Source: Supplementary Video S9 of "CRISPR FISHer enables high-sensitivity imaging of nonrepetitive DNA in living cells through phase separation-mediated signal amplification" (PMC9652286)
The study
The authors develop CRISPR FISHer, in which dCas9 and an sgRNA carrying two PP7 aptamers recruit foldon-GFP-PCP, a trimer-forming GFP fusion, to a chosen DNA sequence. They use it to follow chromosomal loci, small extrachromosomal circular DNAs (eccDNAs) and viral DNA in living human cells.

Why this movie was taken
It belongs to a comparison of native circular eccDNAs, linear versions of the same sequences, and chromosomal loci. Linear eccBEND3 (label in the opening frame) was amplified by PCR and transfected into U2OS cells, which lack the endogenous version, together with CRISPR FISHer targeting the eccDNA junction sequence. Green is foldon-GFP-PCP; bright spots are the labelled foci. Left: 3D view of the GFP signal in a gridded box. Right: 3D plot of spot tracks, with axes in µm and colour bars labelled 'Distance from Origin' and 'Time'. The paper describes tracking over a 5-min period; the frame interval is not given and no clock is printed. Scale bar on the plot 3 µm.

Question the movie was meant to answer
How do individual foci of linearized eccBEND3 move over a few minutes, how far do they travel, and over what space?

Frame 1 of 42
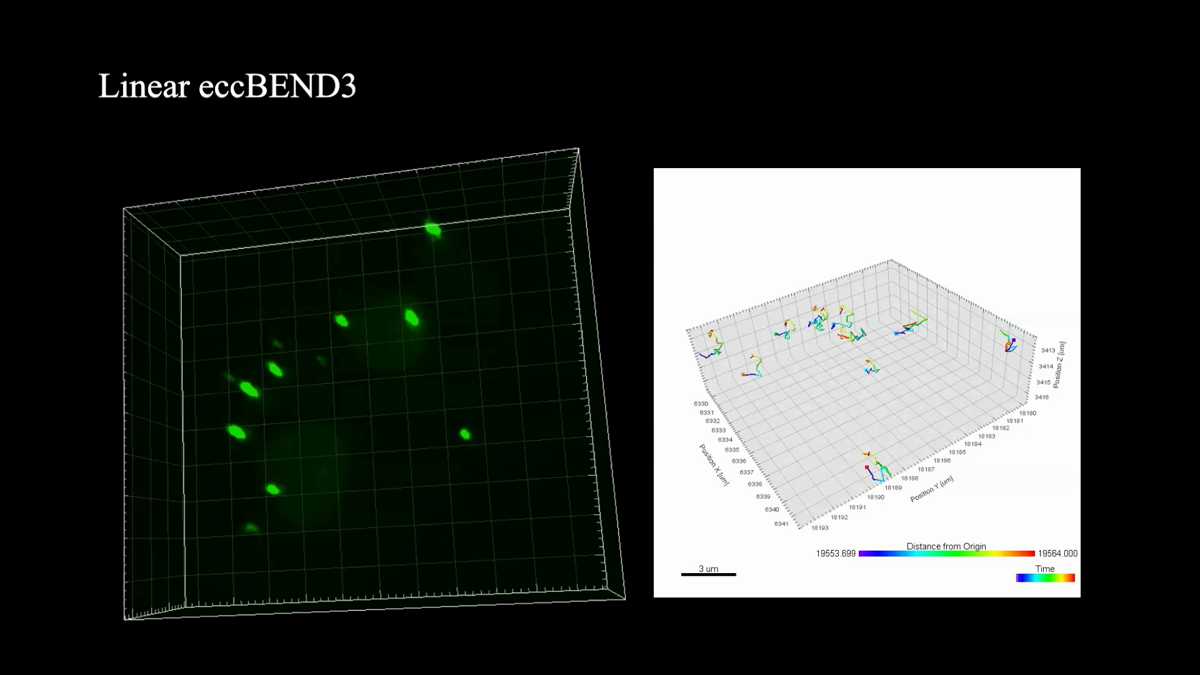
The system is a human U2OS cell carrying transfected linear eccBEND3, DNA with no chromosome attached. dCas9 and its guide bind the junction sequence, and the guide's PP7 aptamers capture foldon-GFP-PCP. Because foldon trimerizes, each bound fusion can recruit further PCP and guides, building a bright assembly on a short target. Such DNA should escape the tethering that holds a chromosomal locus, but it still has to move through crowded chromatin. In other work, free DNA ends also attract repair proteins, which can join or circularize them.

At the start, labelling is already established: about eight bright foci and a few fainter ones lie scattered through a volume of roughly 11 × 13 × 3 µm, plausibly within one nucleus, although no nuclear marker shows its edge. Unbound reporter is low; two faint rounded hazes may be nucleolar accumulation. Brightness differences could reflect copies per focus, assembly size or depth, so a focus need not be one molecule. Their shared elongation is probably optical.

This image alone shows no movement, but the plot already displays full-run tracks, mostly winding within about 1–2 µm, suggesting local, hindered wandering. "Distance from Origin", near 19,560 µm, matches distance from the stage-coordinate zero, so it encodes location rather than distance travelled.

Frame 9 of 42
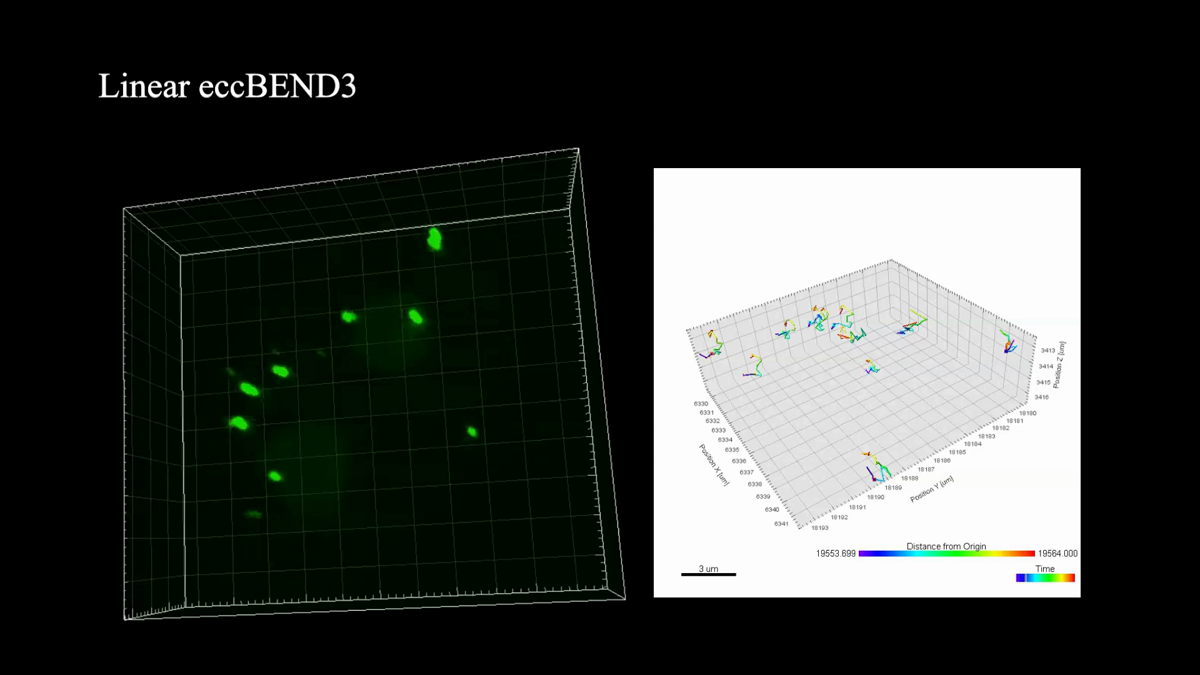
The linear DNA foci are jostling within the nucleus (assumed, since its edge is unmarked) rather than crossing it. Most bright foci shift only 0.2–0.5 µm, the lowest about 0.65 µm; one at the left returns almost to its start. Part of this is shared: nearly all foci sway sideways together and then partly swing back, as expected if the nucleus or stage shifted, so raw tracks overstate DNA mobility. The rest differs by place: the lower-left foci move inward while the uppermost, at the other end, also comes inward by about 0.5 µm, in the opposite direction, which sideways drift alone cannot explain. Nuclear deformation or rotation could contribute, alongside independent diffusion.

One faint focus seems more mobile: it apparently jumps about 1.5 µm to touch a brighter neighbour, then backs away without fusing. A smaller assembly would plausibly diffuse faster, though its identity between frames is uncertain. Several foci look bent or lobed, perhaps from several DNA copies or from motion during z-stack acquisition.

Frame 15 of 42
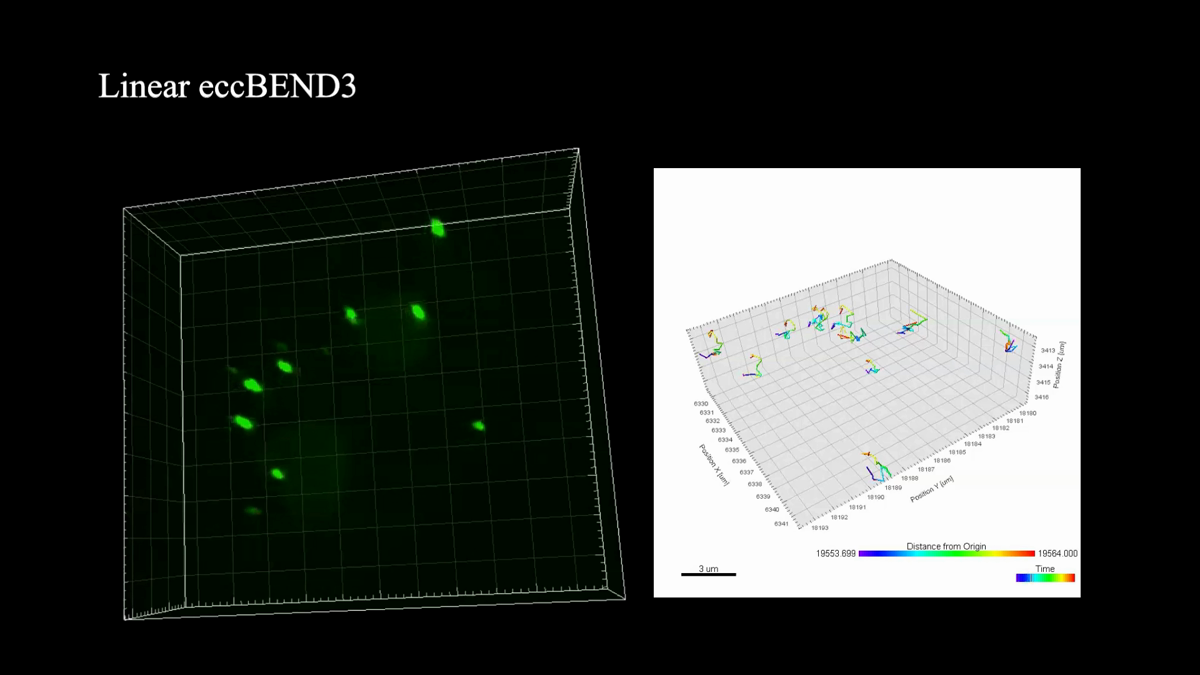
The linear eccBEND3 foci keep wandering locally, and their movements can now be separated better. Most bright foci shift together by about 0.2–0.4 µm toward the uppermost focus, keeping nearly fixed spacing, which points to nuclear or stage drift rather than separate DNA movements.

Three foci depart from this. The left of the central pair jumps roughly 0.5 µm away from the lower-left cluster and then mostly returns, while its partner barely moves; the leftmost focus makes a smaller out-and-back swing of about 0.3 µm in the same steps. Uniform drift cannot spare the partner, so these DNAs are probably rattling within small pockets of chromatin. The uppermost focus reverses its earlier inward run, moving outward by about 0.55 µm, more than the shared shift, and nearly regains its starting distance from the edge; this suggests a swing about a home position, though nuclear deformation may be greatest there. Its outline also becomes more compact, which could reflect less motion during the z-stack or a reoriented cluster of copies.

The same eight bright foci persist without visible merging or splitting, so the assemblies appear stable. Fainter foci change visibility, perhaps by moving in depth.

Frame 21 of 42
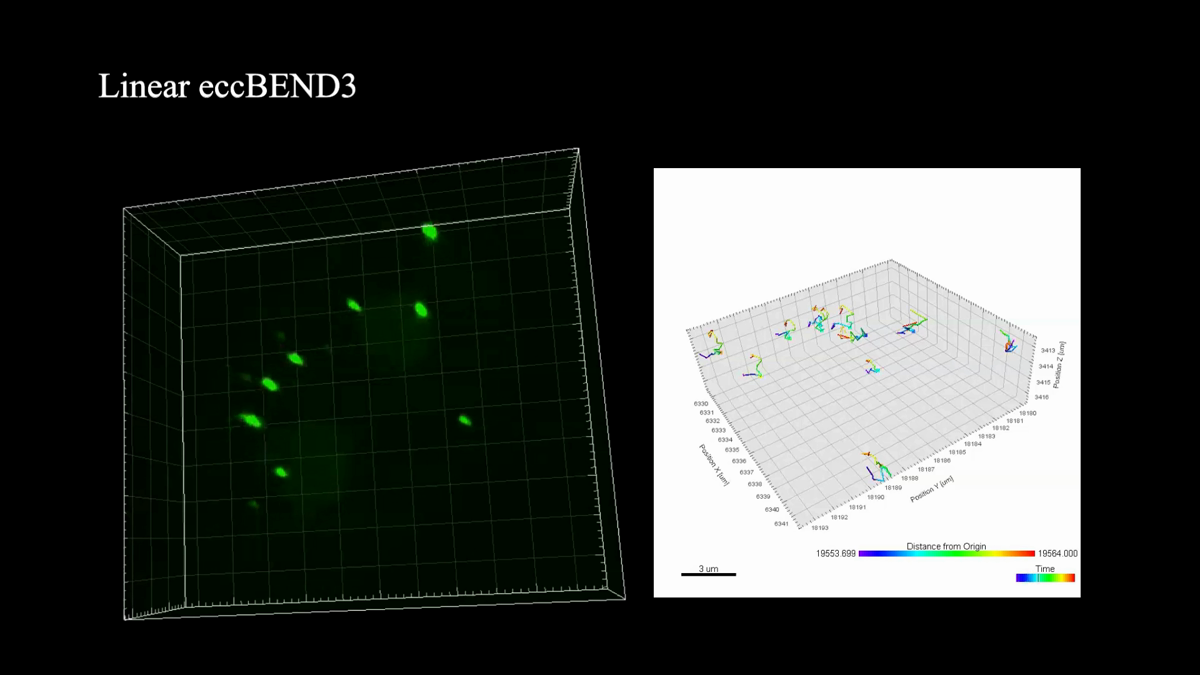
The linear DNA foci are now closing inward from opposite sides of the group, a pattern that shared drift cannot produce. The three upper foci of the left-hand cluster shift about 0.4–0.9 µm toward the middle, while the isolated focus across from them moves about 0.7 µm the other way. The uppermost also turns back by roughly 0.4 µm, so its outward run looks like one swing within a bounded region. The left central focus instead repeats its move away from the left-hand cluster, about 0.5 µm and mainly early, this time without returning.

Nuclear squeezing could pull in the outer foci, but it would be uneven: the isolated focus moves mainly early, the middle of those three mainly late, and the right-hand central focus barely moves. Independent diffusion through yielding chromatin, perhaps on top of slight deformation, fits better. That middle focus outruns its immediate neighbours, so nearby molecules are not rigidly linked.

All eight bright assemblies persist without merging. The leftmost gains a small side lobe, possibly a shifting DNA copy or motion during the z-stack.

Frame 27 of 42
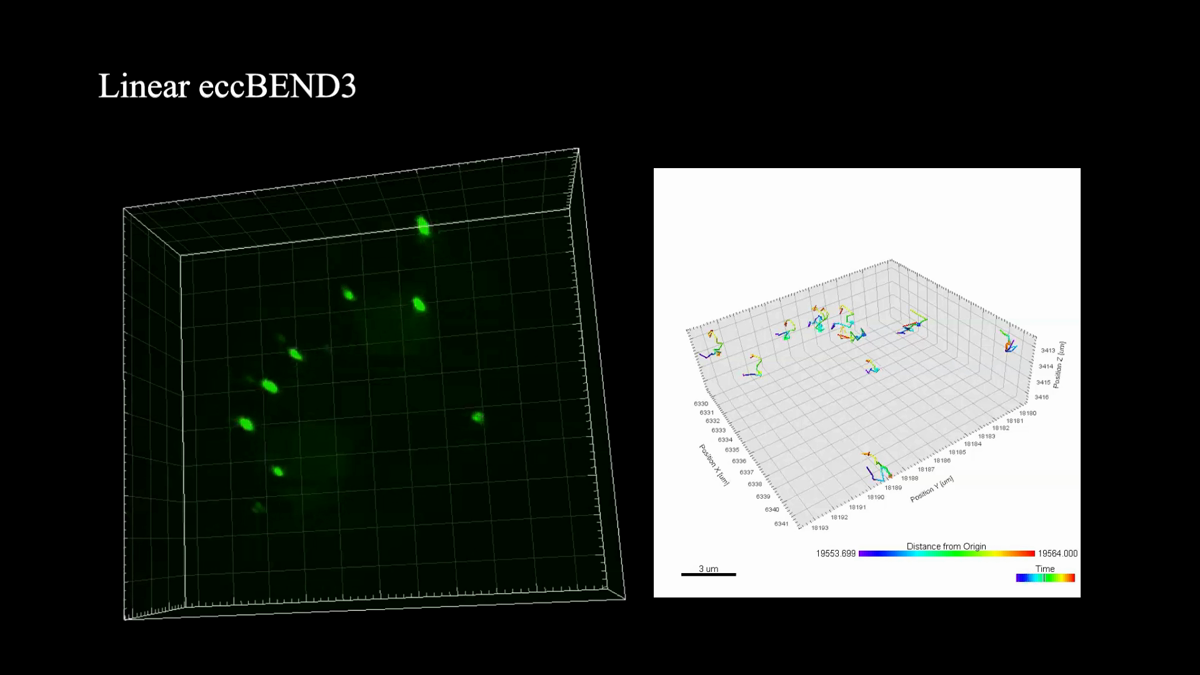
The linear DNA foci now partly reverse their inward drift, which fits confined wandering better than directed transport. The isolated focus regains about 0.6 µm outward, mostly early, roughly cancelling its previous excursion, as expected if crowded chromatin repeatedly turns it back. It also ends dimmer, rounder and grainier, perhaps because the assembly moved in depth or its copies rearranged.

The response is not a uniform recoil. The leftmost focus moves outward by only about 0.3 µm, mainly late, while its two upper neighbours keep most of their inward shift. The left central focus slips sideways, then turns toward the uppermost focus, about 0.5 µm net. The uppermost and right central foci move roughly the same way but less, so local deformation or drift may contribute there.

The leftmost focus loses its side lobe without releasing a visible new spot, which favours motion during the z-stack or reorientation over a separating DNA copy. All eight bright assemblies persist.

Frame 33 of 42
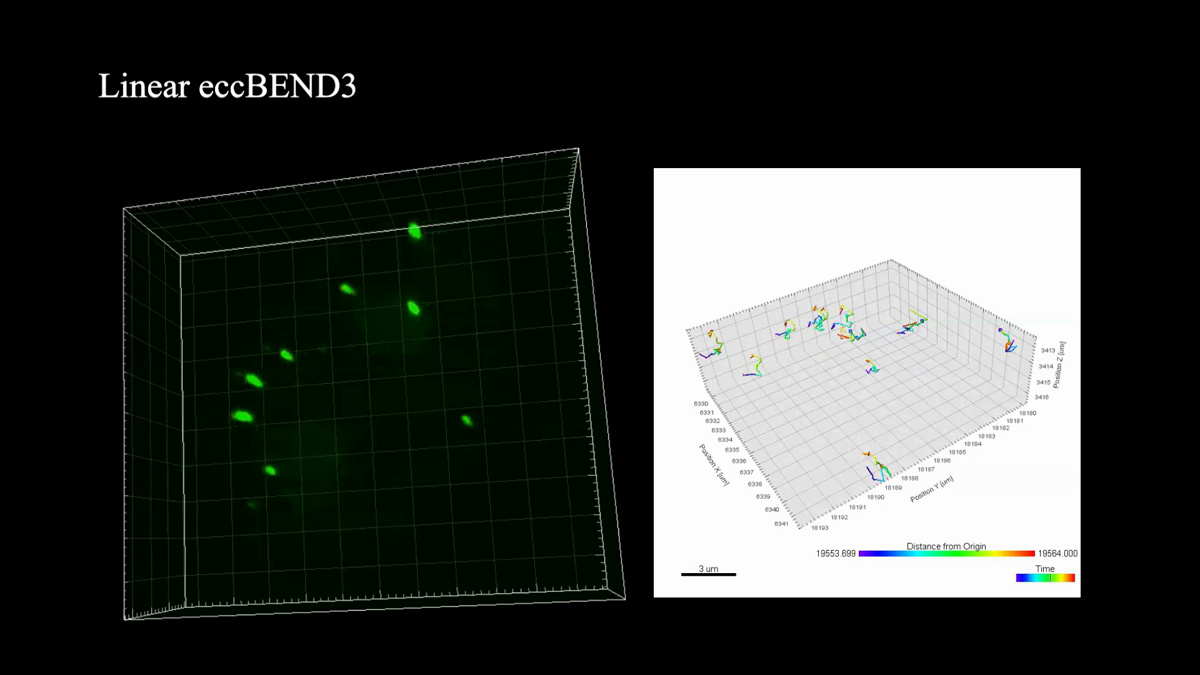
The foci now swing mostly together. All the bright foci but the left central, and the faint one below the left-hand cluster, move at least partly the same way, usually by about 0.3–0.5 µm, away from the isolated focus's side, so nuclear or stage drift, with a turn of one or two degrees, probably accounts for much of this.

The middle focus of the left-hand trio goes further, about 0.9 µm, undoing much of its earlier inward run; roughly half of that exceeds the shared shift, so the return still favours confinement over transport, though less strongly than the raw distance suggests. The leftmost, middle and left central foci also shift late toward the upper edge by about 0.3–0.4 µm, while the uppermost and right central only slide sideways. Uniform drift cannot explain that; rotation or deformation might contribute, but the uneven steps leave room for independent diffusion.

The isolated focus turns inward again by about 0.5 µm, but the shared shift and slight turn account for nearly all of it, so this is not good evidence for another swing of its own. It regains a more elongated form; its earlier graininess was therefore reversible, favouring depth change or blur over assembly breakdown. All eight bright assemblies persist without visible fusion or splitting.

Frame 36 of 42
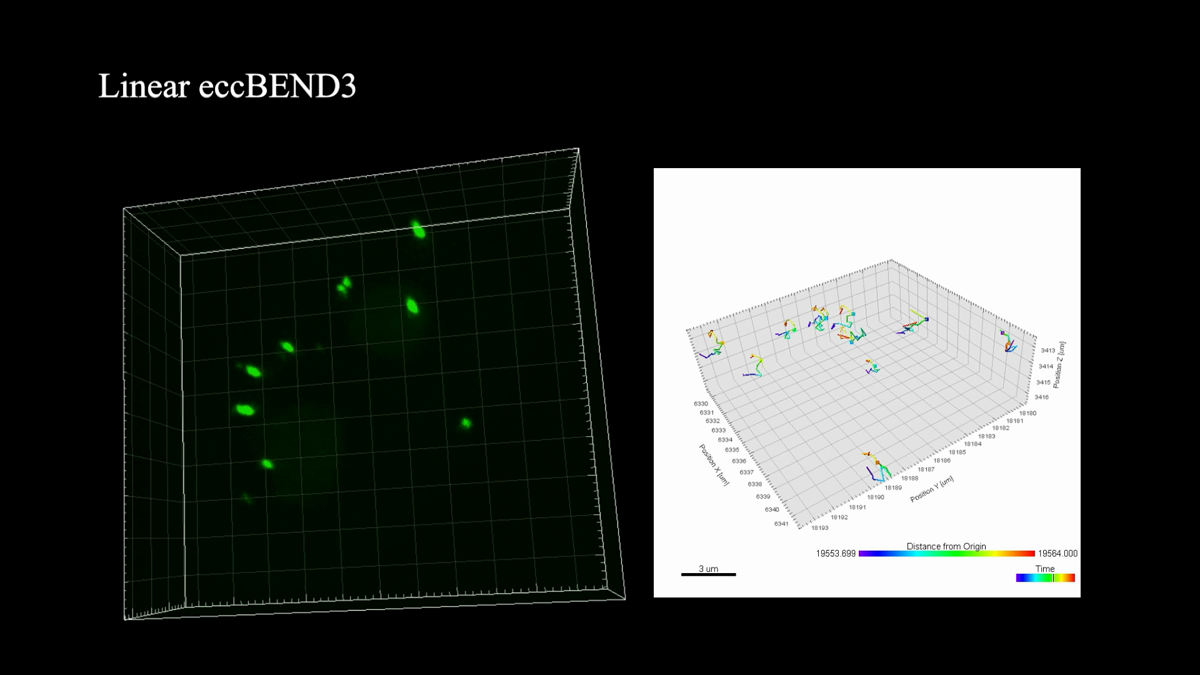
The left central focus now shows two lobes about 0.4 µm apart, the clearest hint so far that one bright focus can contain more than one DNA copy. Two linear molecules, perhaps held loosely by bridging foldon-GFP-PCP or by joined ends, could have shifted within the same pocket. Movement of a single assembly during the z-stack could also produce the doublet, and the lobes have not moved far enough apart to establish separation.

Elsewhere, the motion looks more collective. The left-hand foci, including the lowest pair, shift about 0.3–0.5 µm toward the upper edge, the lowest pair also edging away from the isolated focus's side; the uppermost slides about 0.2 µm toward that side, and the isolated focus drops slightly. That pattern fits a nuclear turn of about two degrees on top of a small shared drift better than drift alone, strengthening the earlier suggestion of rotation. The right central focus moves little, as expected for a point where turn and drift nearly cancel, so it does not argue against this.

The isolated focus again becomes rounder and irregular, so this change recurs without loss of the assembly.

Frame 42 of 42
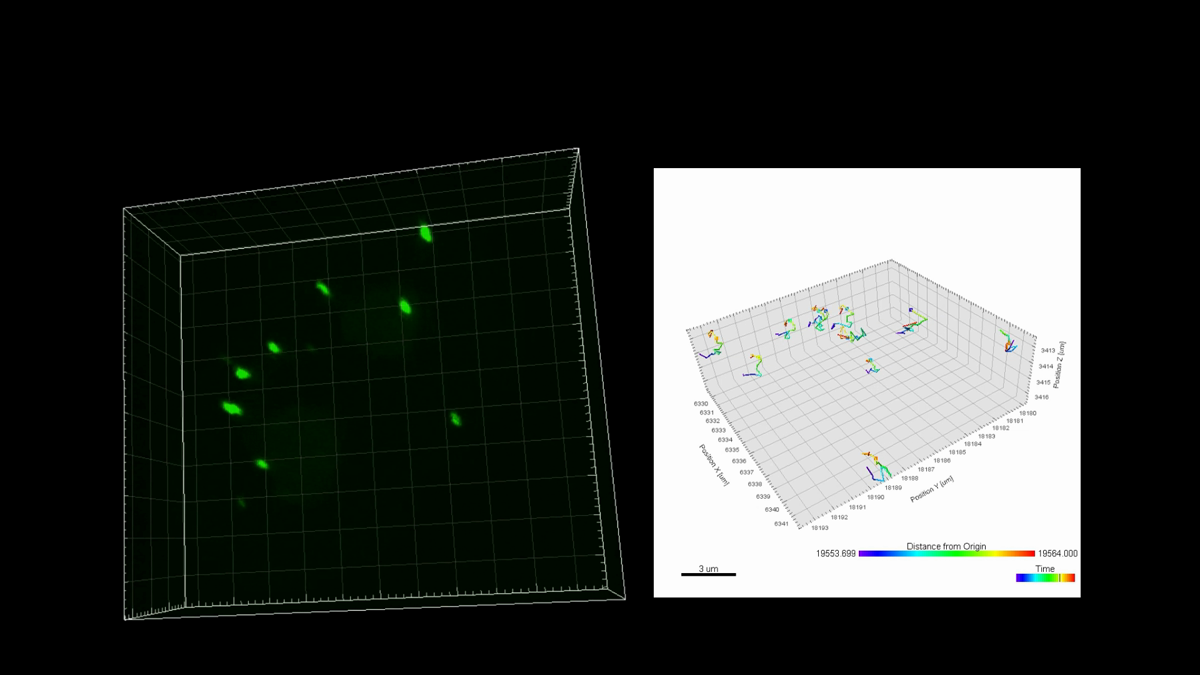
The left central focus makes the largest excursion seen, about 1.1 µm toward the left-hand cluster's side, the larger part early. Its doublet is already a single spot by mid-interval, and no second focus appears. A fast-moving assembly caught during the z-stack now explains the doublet better than two separating DNA copies, so I would weaken that earlier reading, although two copies drawing back together remains possible.

The upper two foci of the left-hand trio also shift early, then most foci, including the isolated one, slide the same way by about 0.2–0.5 µm, probably nuclear or stage drift. The uppermost moves about 0.4 µm the opposite way, so local motion or deformation contributes; the earlier simple turn does not continue.

All eight bright assemblies last to the end, though most are dimmer than at the start, and the faint nuclear haze has dimmed too, as photobleaching would cause. Individual foci have ranged over roughly 1–2 µm within a group about 15 µm long, and much of that range is shared. This fits DNA held or hindered by its surroundings, but does not show that it is untethered; a chromosomal locus in a moving nucleus could also gain displacement this way. Other work found only confined or subdiffusive motion of delivered DNA inside nuclei (PMC4564760). Comparison with circular DNA or chromosomal loci needs drift-corrected tracks.

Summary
CRISPR FISHer makes short target DNA visible by recruiting PP7-bearing guides and dCas9 to the junction sequence, where trimerizing foldon-GFP-PCP builds a bright assembly. Here it marks transfected linear eccBEND3 in a U2OS cell, presumably within one nucleus. Eight bright assemblies last from frame 1 to frame 42 without confirmed fusion, splitting or loss. Their signal falls by roughly 15–45%, and the faint nuclear haze dims too, so photobleaching is the likely cause.

The foci jostle through frame 15. Several then close inward by frame 21, partly reverse by frame 27, and move more collectively between frames 27 and 36. By frame 42 the left central focus makes an excursion of about 1.1 µm. Turning back repeatedly suggests DNA hindered by its surroundings, although nuclear or stage movement contributes to many steps.

Comparing first and last frames tempers this. Most foci end about 0.6–1.4 µm away in the same general direction, and the left central about 2 µm, so much net displacement is shared, with a turn of about two degrees. I therefore cannot claim that these tracks demonstrate untethered DNA. No clock is printed, so I give times as frame numbers; the 42 frames hold only 15 different images, each kept for about three frames.

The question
The movie answers partly. Individual foci wander irregularly, usually 0.2–0.7 µm between the frames I described and about 0.2 µm per recorded step. They range over roughly 1–2 µm within a group about 15 µm long, and none crosses it. Frames 21 and 27 show reversals, frame 33 shared movement, and frames 36–42 the largest excursion.

After subtracting the common shift and turn, most foci end only about 0.15–0.35 µm from where they started, but the left central and uppermost about 0.9–1.0 µm. Over the whole clip the corrected ranges are about 0.3–1.2 µm. These are projected estimates, taking the grid squares around the cell as about 2 µm, which agrees with the track plot's axes. True path length, diffusion rate and confinement need drift-corrected 3D tracks and a frame interval. The time-bar cursor stops near three-quarters, so the full-run tracks extend beyond this clip; if the full bar is the 5-min run, the clip covers about 3.7 min at about 16 s per step.

The companion movies give only a qualitative comparison: repeat loci on chromosome 13 have tracks that stay under about 1 µm, while native circular eccGABRR1 tracks run for several micrometres. The cells and sequences differ, and those tracks also lack drift correction.

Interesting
1. The group shortens along its long axis: the projected distance from the uppermost focus to the lowest bright one falls about 7–8%, from 15.0 to 13.9 µm, mostly by frame 15 and then nearly level. The nucleus may be deforming or tilting, or the DNA may be moving separately. I am moderately sure of the shortening, but not its cause. Co-imaging lamin and a chromatin marker would separate these.

2. The lowest bright focus and its faint neighbour stay about 2 µm apart (1.8–2.2 µm) while both move about 1.4 µm. They may share one chromatin domain, or be linked by joined DNA; whole-nucleus motion is simpler. Confidence is low for a link. Correlated motion after drift correction, and two-colour DNA with blocked ends, would test it.

3. The left central focus moves far more than its right-hand partner between frames 33 and 42, about 1.2 against 0.45 µm. It may have escaped a chromatin pocket or briefly lost an attachment. The excursion is clear; its mechanism is a guess. Faster imaging with labelled chromatin, and comparison with circular DNA in the same nucleus, would help.

